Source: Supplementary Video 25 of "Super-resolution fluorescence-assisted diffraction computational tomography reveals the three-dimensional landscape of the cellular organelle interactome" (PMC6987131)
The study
The authors build a microscope combining label-free 3D optical diffraction tomography (ODT), which maps refractive index, with 2D super-resolution fluorescence (Hessian SIM). They use it to follow organelles in living cells, including dark, low-index vacuoles they call dark-vacuole bodies (DBs).

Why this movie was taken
It belongs to a set of close-ups of DBs and neighbouring organelles. It is ODT only, with no fluorescent label and no stated treatment; the cells are most likely COS-7. One Z plane is shown in a single panel. Grey level is refractive-index difference (Δn, -0.013 black to 0.027 white). In the paper, DBs appear darker than the cytosol, lipid droplets are the brightest vesicles, lysosomes are larger and less bright, mitochondria are worm-like, and the nuclear membrane is a continuous line around the nucleus. Here that line is probably the roughly vertical one at left; this is inferred, as nothing is labelled. A companion video probably shows a plane 0.68 µm away. About 5 s per frame, clock 00:00 to 04:05 (min:s). Scale bar 1 µm.

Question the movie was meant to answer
How do DBs and the nuclear membrane behave relative to each other over time in this plane?

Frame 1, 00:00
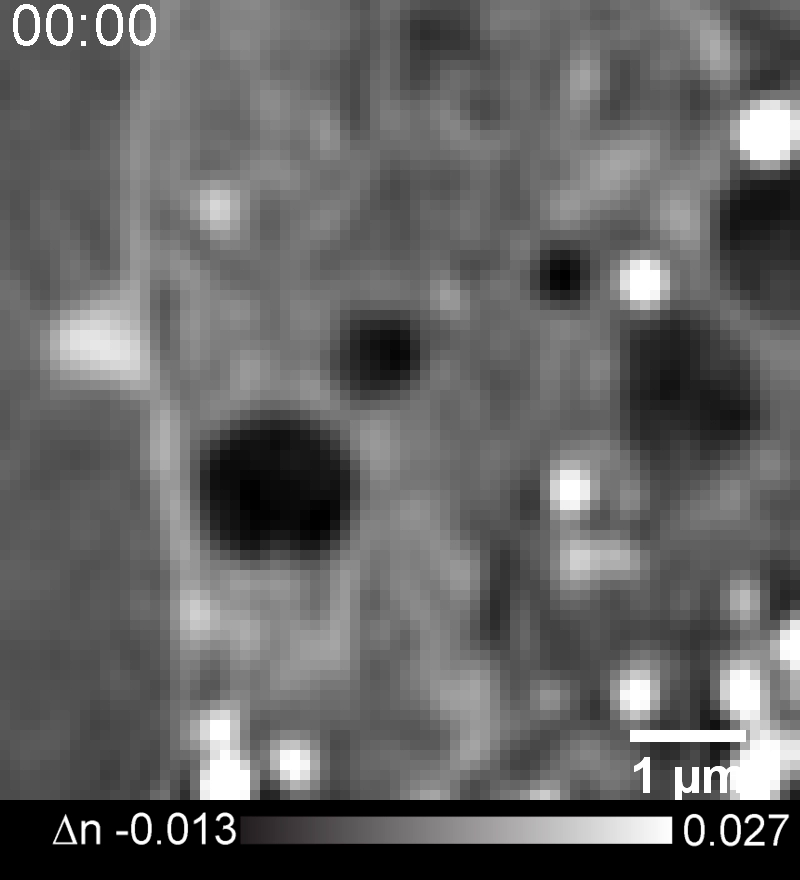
This is the perinuclear cytoplasm of a living cell, probably COS-7, where dark-vacuole bodies (DBs) lie among denser organelles beside the nucleus. Contrast comes from refractive index, which mostly tracks dry mass. A DB darker than cytosol therefore holds a dilute, watery lumen, while lipid droplets, packed with neutral lipid, are the brightest bodies. The nuclear envelope, a double membrane continuous with the ER and backed by a stiff lamina in animal cells, is probably the thin line separating smooth nucleoplasm from the granular cytoplasm. In other systems, fluid-filled vacuoles grow by fusion or water influx, and motors or cytoskeletal rearrangement move them. The movie asks whether DBs approach, touch or deform the envelope.

At the start, the largest DB, about 1.3 µm across and nearly round, sits with the envelope line only about 0.25 µm from its edge. That is close to the resolution limit, and DBs far from the nucleus carry a rim at the same distance, so neither contact nor a true gap can be read here. Two smaller DBs lie farther into the cytoplasm, still separate, and two broader, paler ones are probably cut off-centre or less dilute. Lipid droplets cluster nearby, one close to the smallest DB. A dense wedge on the nuclear side of the envelope could be condensed chromatin, nucleolar material or a membrane fold.

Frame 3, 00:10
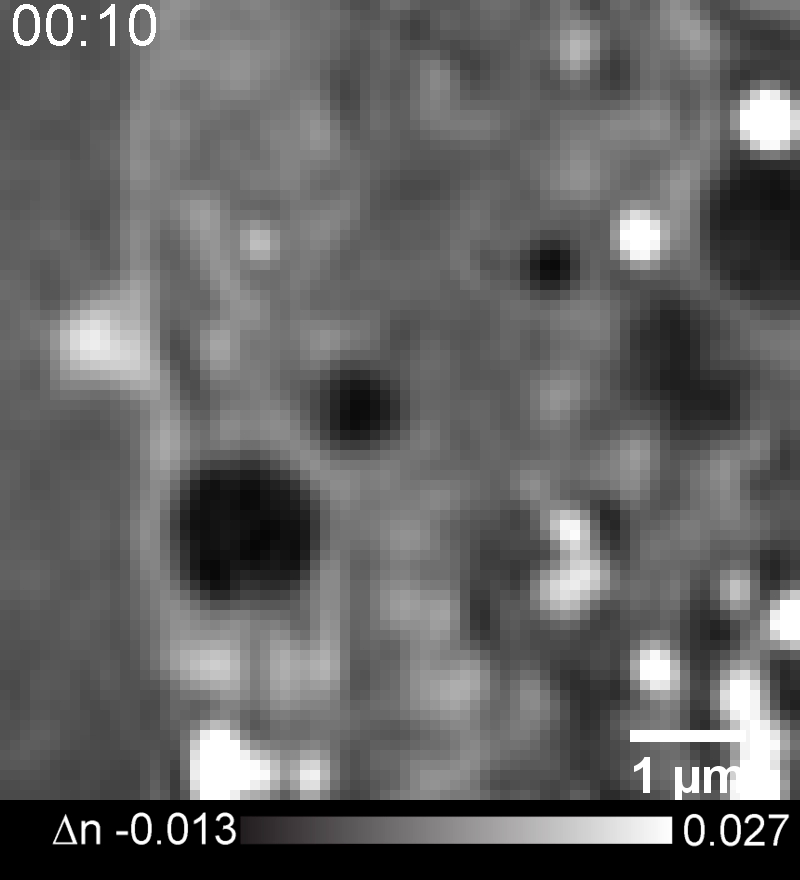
The largest DB first moves toward the nucleus, then slides along it, and the nuclear envelope yields beside it. In the first 5 s the DB shifts about 0.3 µm, mainly toward the envelope, and in the next 5 s it travels mostly parallel to it. The neighbouring envelope bows about 0.2 µm into the nucleus, mostly during the first step, while the stretch beyond the dense wedge barely moves. The envelope line stays about 0.25 µm from the DB, no farther than the rim that surrounds every DB here, so contact is neither shown nor excluded.

The DB may be pressing on the envelope, directly or through a thin layer of cytoplasm or ER, or cytoskeletal forces may be moving both. The middle DB moves along the nucleus at a similar pace, about 0.05 µm/s, which favours shared cytoplasmic motion. The smallest DB and its neighbouring lipid droplet shift the opposite way, so whole-field drift cannot explain it. All three compact DBs remain separate; the broad pale DB becomes irregular, probably as its section through this plane changes.

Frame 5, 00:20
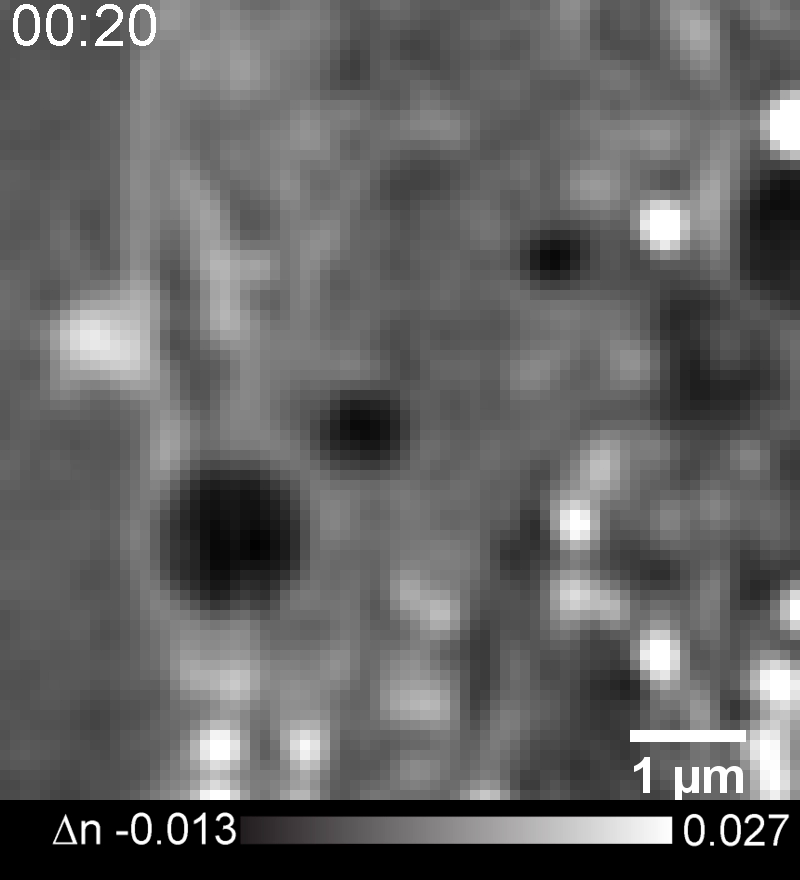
The largest DB keeps creeping along the nucleus, then eases back toward it. In the first 5 s it moves about 0.15 µm parallel to the envelope. In the next 5 s it shifts about 0.1 µm toward the nucleus, and the thin line beside it bows only slightly further, with no resolvable contact. The envelope near the dense wedge stays put, so any deformation remains local. The middle DB makes a similar initial step, then nearly stops and looks flattened. Its spacing from the largest DB hardly changes, consistent with both being carried in the same cytoplasm.

Farther from the nucleus, the broad pale DB and two lipid droplets move 0.2–0.3 µm outward, while the smallest DB barely moves. Its gap to the nearest droplet widens, arguing against a rigid tether between them. These opposing motions suggest separate cytoskeletal pulls or local flows. The irregular DB develops a paler centre, then becomes C-shaped, perhaps from lumenal material, membrane infolding or a changing section. No DBs fuse.

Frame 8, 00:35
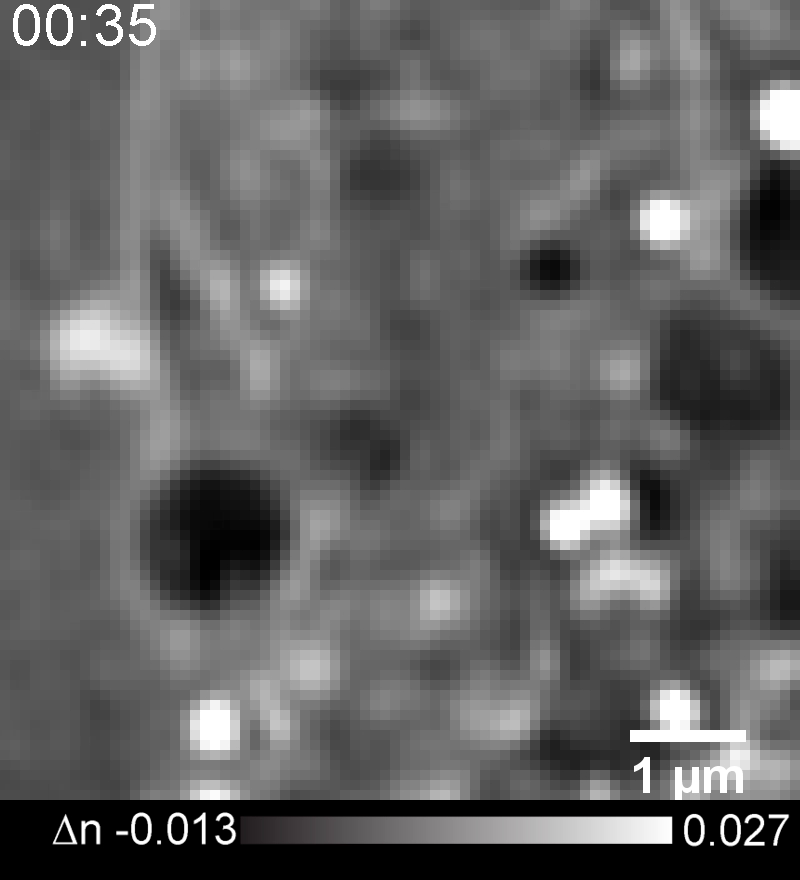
The largest DB stays put for about 5 s, then shifts about 0.15 µm toward the nucleus, mostly in the next 5 s, and stays there. The nuclear envelope beside it bows slightly further inward, by about 0.1 µm, while the stretch near the dense wedge holds still. The envelope line is now no denser than the rim on the DB's cytoplasmic side, so it cannot be told apart from that rim. The nuclear edge has still retreated, which fits local yielding under a nearby load, although shared cytoskeletal pull could also produce it.

The middle DB fades and becomes irregular here, without following that inward move. In the companion plane, probably 0.68 µm away, its profile darkens over the same seconds and ends about 0.8 µm wide, so it has mostly shifted in depth; it has not shrunk or filled. The largest DB's profile is also slightly narrower here, about 1.15 µm, than in that plane, about 1.3 µm, so its widest section probably lies that way. The two remain apart, so fusion is unlikely. The broad C-shaped DB rounds up again, favouring transient deformation or a changing section over lasting infolding.

One lipid droplet enlarges, then appears as two touching lobes, probably because a second droplet enters the plane beside it rather than by division. The dark patch next to it may be another DB or a diffraction effect.

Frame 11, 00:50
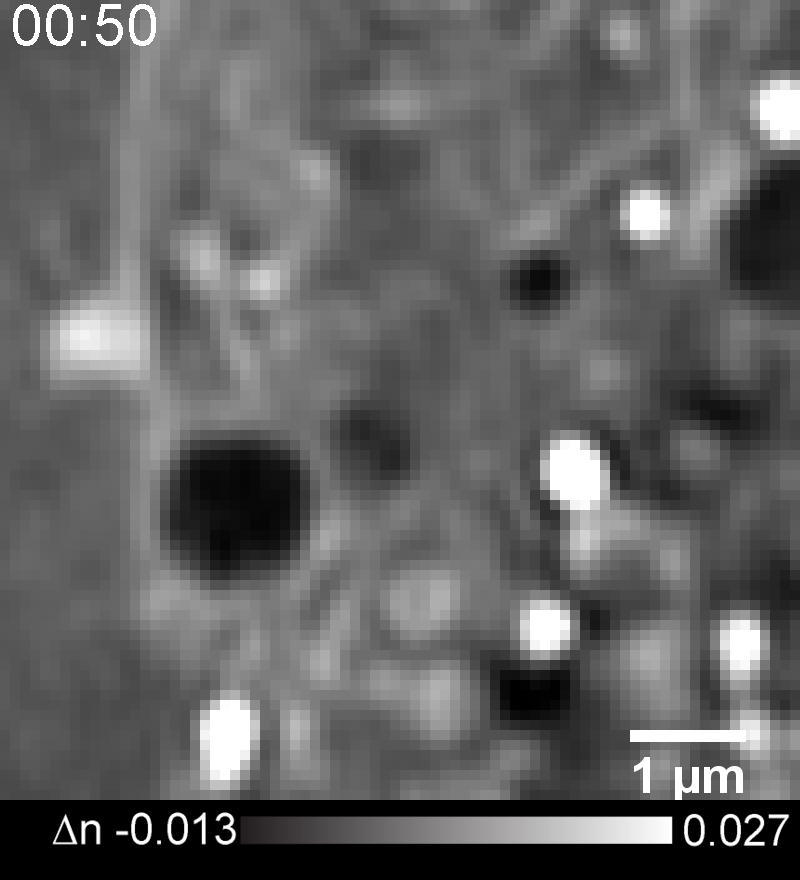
The largest DB now backs away from the nucleus and the envelope beside it springs back. It holds still for about 5 s, then slides roughly 0.15 µm along the envelope toward the dense wedge. In the last 5 s it shifts another 0.1 µm that way and nearly 0.2 µm into the cytoplasm. The inward bow flattens by about 0.2 µm while the wedge stays put. Local recovery fits an elastic, lamina-backed envelope released from a load, although one shared cytoskeletal or cytoplasmic force could still move both.

The middle DB stays pale and irregular here while remaining dark and about 0.8 µm wide in the companion plane, so it lies mostly out of this section and has not shrunk. It barely moves as the largest DB nears it, which weakens the idea that the same cytoplasm carries both; they stay separate. The broad pale DB loses its outline, leaving a dark sliver, probably by leaving the plane or deforming. Another DB appears beneath a newly arrived lipid droplet. The two touching droplets become one oval body; overlap in depth is likelier than coalescence, but this plane cannot decide.

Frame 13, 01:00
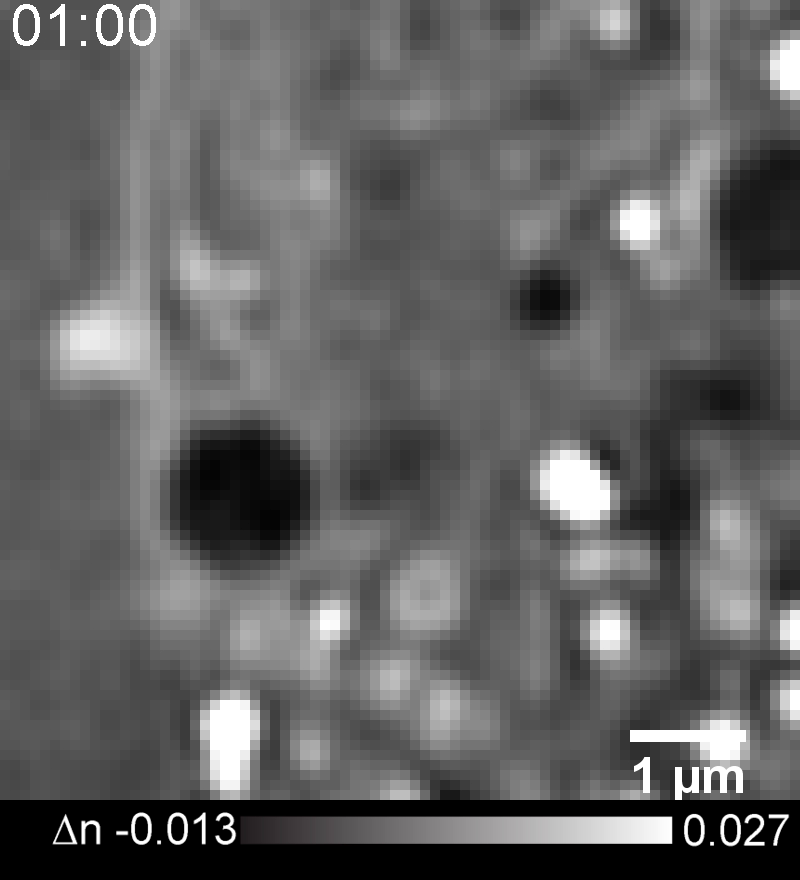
The largest DB has nearly stalled beside the nucleus: it holds still for 5 s, then creeps about 0.1 µm along the envelope toward the dense wedge. The envelope stays close to its recovered position and the thin gap persists, so sliding along the nucleus need not indent it. This fits a load that depends on the DB's inward movement, though a shared cytoskeletal force remains possible.

The smallest DB also pauses, then shifts about 0.15 µm the opposite way, again arguing against whole-field drift. The middle DB fades and smears once more without the largest DB growing, so a changing section remains likelier than fusion.

Movement is faster farther from the nucleus. One lipid droplet travels about 0.5 µm outward, and the DB beside it disappears within 5 s, probably by leaving the plane; my identification of it as a DB is less secure, since diffraction near the droplet could contribute. The oval droplet reorients but is still oval at the end; a coalesced droplet should round up under surface tension, so this favours two closely apposed droplets.

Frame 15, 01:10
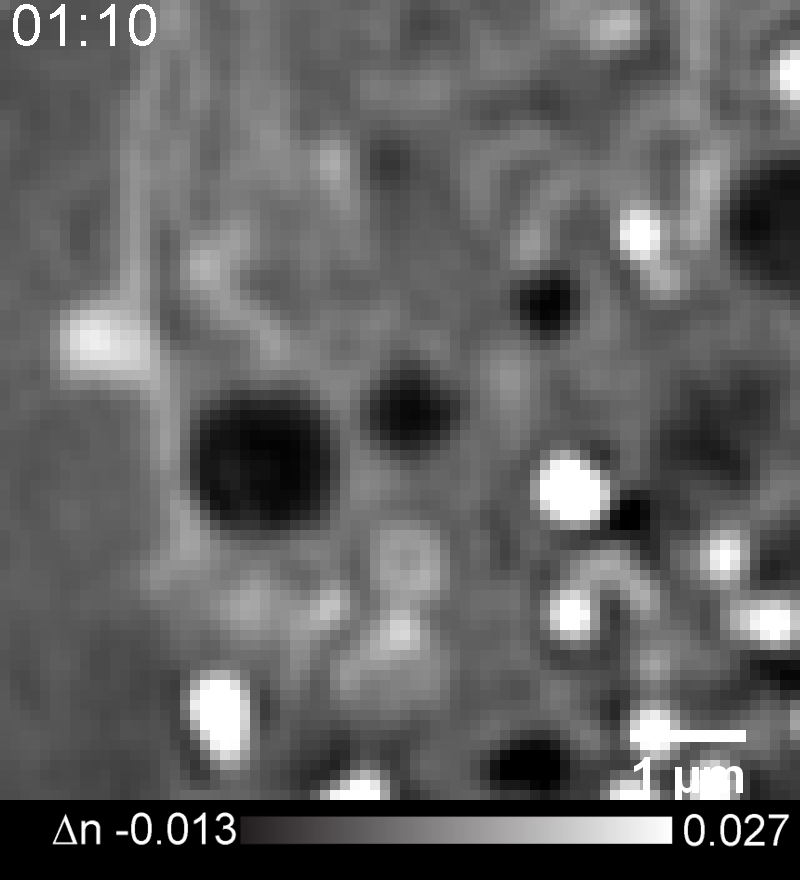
The largest DB speeds up and moves away from the nucleus, and the envelope follows it outward. It moves about 0.1 µm in the first 5 s and about 0.2 µm in the next, partly along the envelope toward the dense wedge and partly into the cytoplasm. The envelope beside it swings about 0.2 µm outward while the wedge barely moves. Elastic recovery could explain this, but envelope and DB may also be pulled together or linked.

The middle DB sharpens into a compact dark body and makes a similar, parallel move, restoring some support for shared cytoplasmic motion. Its return, with the largest DB unshrunken and a gap between them, confirms a changing section over fusion. The smallest DB hardly moves, so the motion is local. Another DB enters the plane deeper in the cytoplasm.

The oval droplet elongates, then becomes nearly round, undercutting my argument against coalescence; a second droplet leaving the plane fits too. Below it, a worm-like body, probably a mitochondrion, arches around a smaller droplet.

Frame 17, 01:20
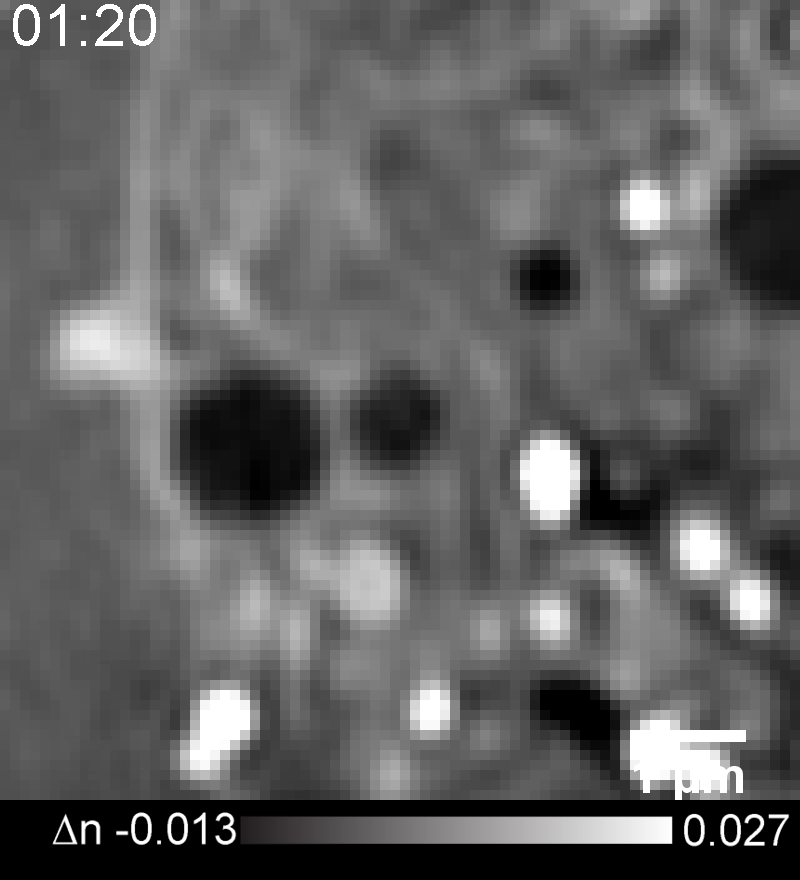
The largest DB reverses, and the nuclear envelope swings with it. During the first 5 s the DB drifts 0.1–0.15 µm outward and toward the dense wedge; in the next 5 s it moves about 0.2 µm toward the nucleus. The adjacent envelope edges outward, then bows about 0.2 µm inward, while the stretch by the wedge holds. Their movements match closely in time, but pushing and a shared force still look alike.

In that second step a paler round body, probably a lysosome, also shifts about 0.2–0.3 µm toward the nucleus. The middle DB moves about 0.3 µm, more along the nucleus than toward it, while the smallest DB does neither. This strengthens the case for local movement of perinuclear cytoplasm, perhaps cytoskeleton-driven, carrying organelles and loading the envelope. The two nearer DBs stay separate.

Farther out, a DB travels about 0.6 µm and becomes oblong, so it probably deforms or changes section. The nearly round lipid droplet becomes oval again, favouring two apposed droplets over coalescence.

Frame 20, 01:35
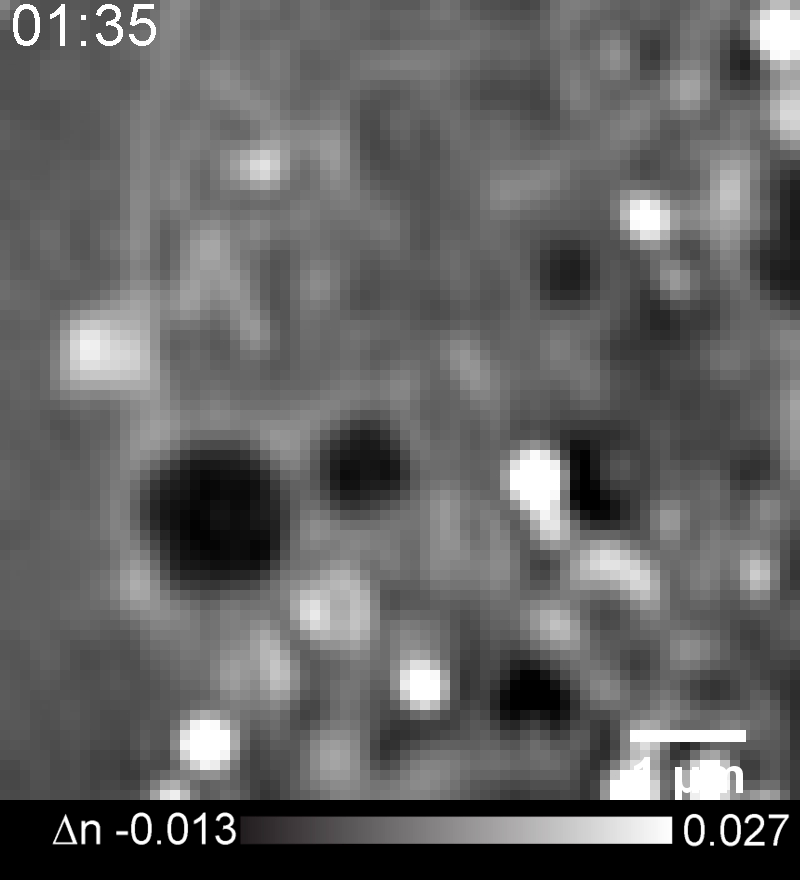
The largest DB is now carried farther along the nucleus and toward it, gathering speed, and the indentation in the nuclear envelope travels with it. The DB first slides about 0.2 µm away from the dense wedge, then turns partly inward, and covers about 0.3 µm in the last 5 s. The envelope bows about 0.4 µm inward at the DB's new position while the wedge hardly moves. In the companion plane a lipid droplet rests against the DB's nuclear flank and travels about 0.4 µm with it, lying where the far end of the bend forms here. DB and droplet may therefore load the envelope together, and some of the bright bend is probably the droplet seen through depth. A shared force could do the same.

The middle DB and the probable lysosome also shift 0.4–0.5 µm the same way. The smallest DB drifts slightly outward and fades here while darkening in the companion plane, so it is moving in depth. This again fits regional cytoplasmic motion, but the largest DB travels farthest, so the group is not rigid. The lysosome now shows a paler centre and a dense spot, perhaps uneven contents or a neighbouring vesicle. The oval droplet becomes teardrop-shaped, as expected of two unequal droplets pressed together.

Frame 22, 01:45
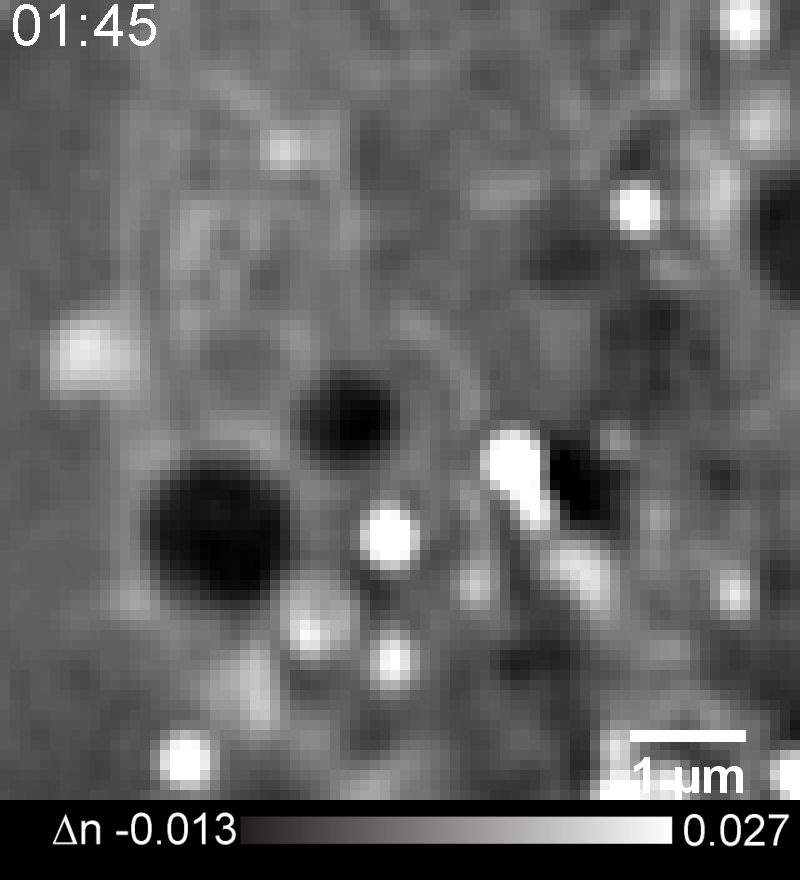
The largest DB overshoots and partly recoils along the nucleus, without pushing farther into it. It slides about 0.25 µm away from the dense wedge in 5 s, then returns just under 0.1 µm. The envelope stays bowed beside it, and the stretch at and beyond the wedge shifts roughly 0.1 µm inward. That departs from the earlier strictly local yielding, suggesting load spread along the envelope or a small nuclear movement.

The probable lysosome makes the same excursion and partial return, but the middle DB moves about 0.4 µm toward the wedge and nucleus, mostly in the second step. Neighbours 1.5 µm apart are therefore driven separately, perhaps by different cytoskeletal tracks, which weakens the idea of one regional flow.

A lipid droplet appears between these organelles, having entered the plane or been transported about 1 µm. The smallest DB and one deeper DB fade, probably leaving the plane. The teardrop droplet keeps its shape, supporting two unfused droplets.

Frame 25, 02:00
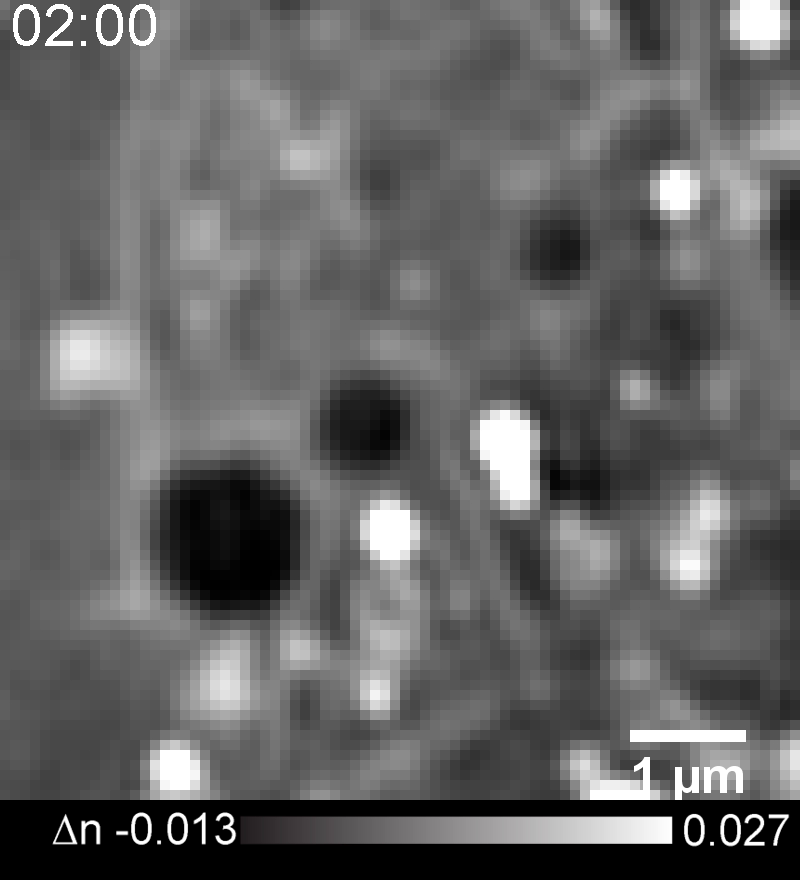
The largest DB is settling into its new site, and the nuclear envelope stays bowed beside it. The DB eases about 0.1 µm away from the nucleus in the first 5 s, then only jitters; the envelope barely relaxes. In the companion plane the lipid droplet at the DB's nuclear flank also stays almost still, at the end of the bend. The deformation therefore outlasts the DB's fast movement, as expected if DB and droplet form a static load or if all three are anchored together.

Its neighbours move independently. The middle DB and adjacent lipid droplet step 0.1–0.15 µm toward the wedge, then partly or fully back. The probable lysosome glides roughly 0.6 µm outward, mostly in 10 s, elongating beside that droplet; directed motor transport is plausible. Its dense spot stays behind, so it was probably a neighbouring vesicle, although budding is possible.

A blurred DB farther out regains a compact outline in place, while the dark body beside the teardrop droplet dwindles; both fit changing sections. A thin, 3 µm strand, perhaps a mitochondrion or ER tubule, becomes continuous between the DBs and the teardrop droplet, which stays unrounded.

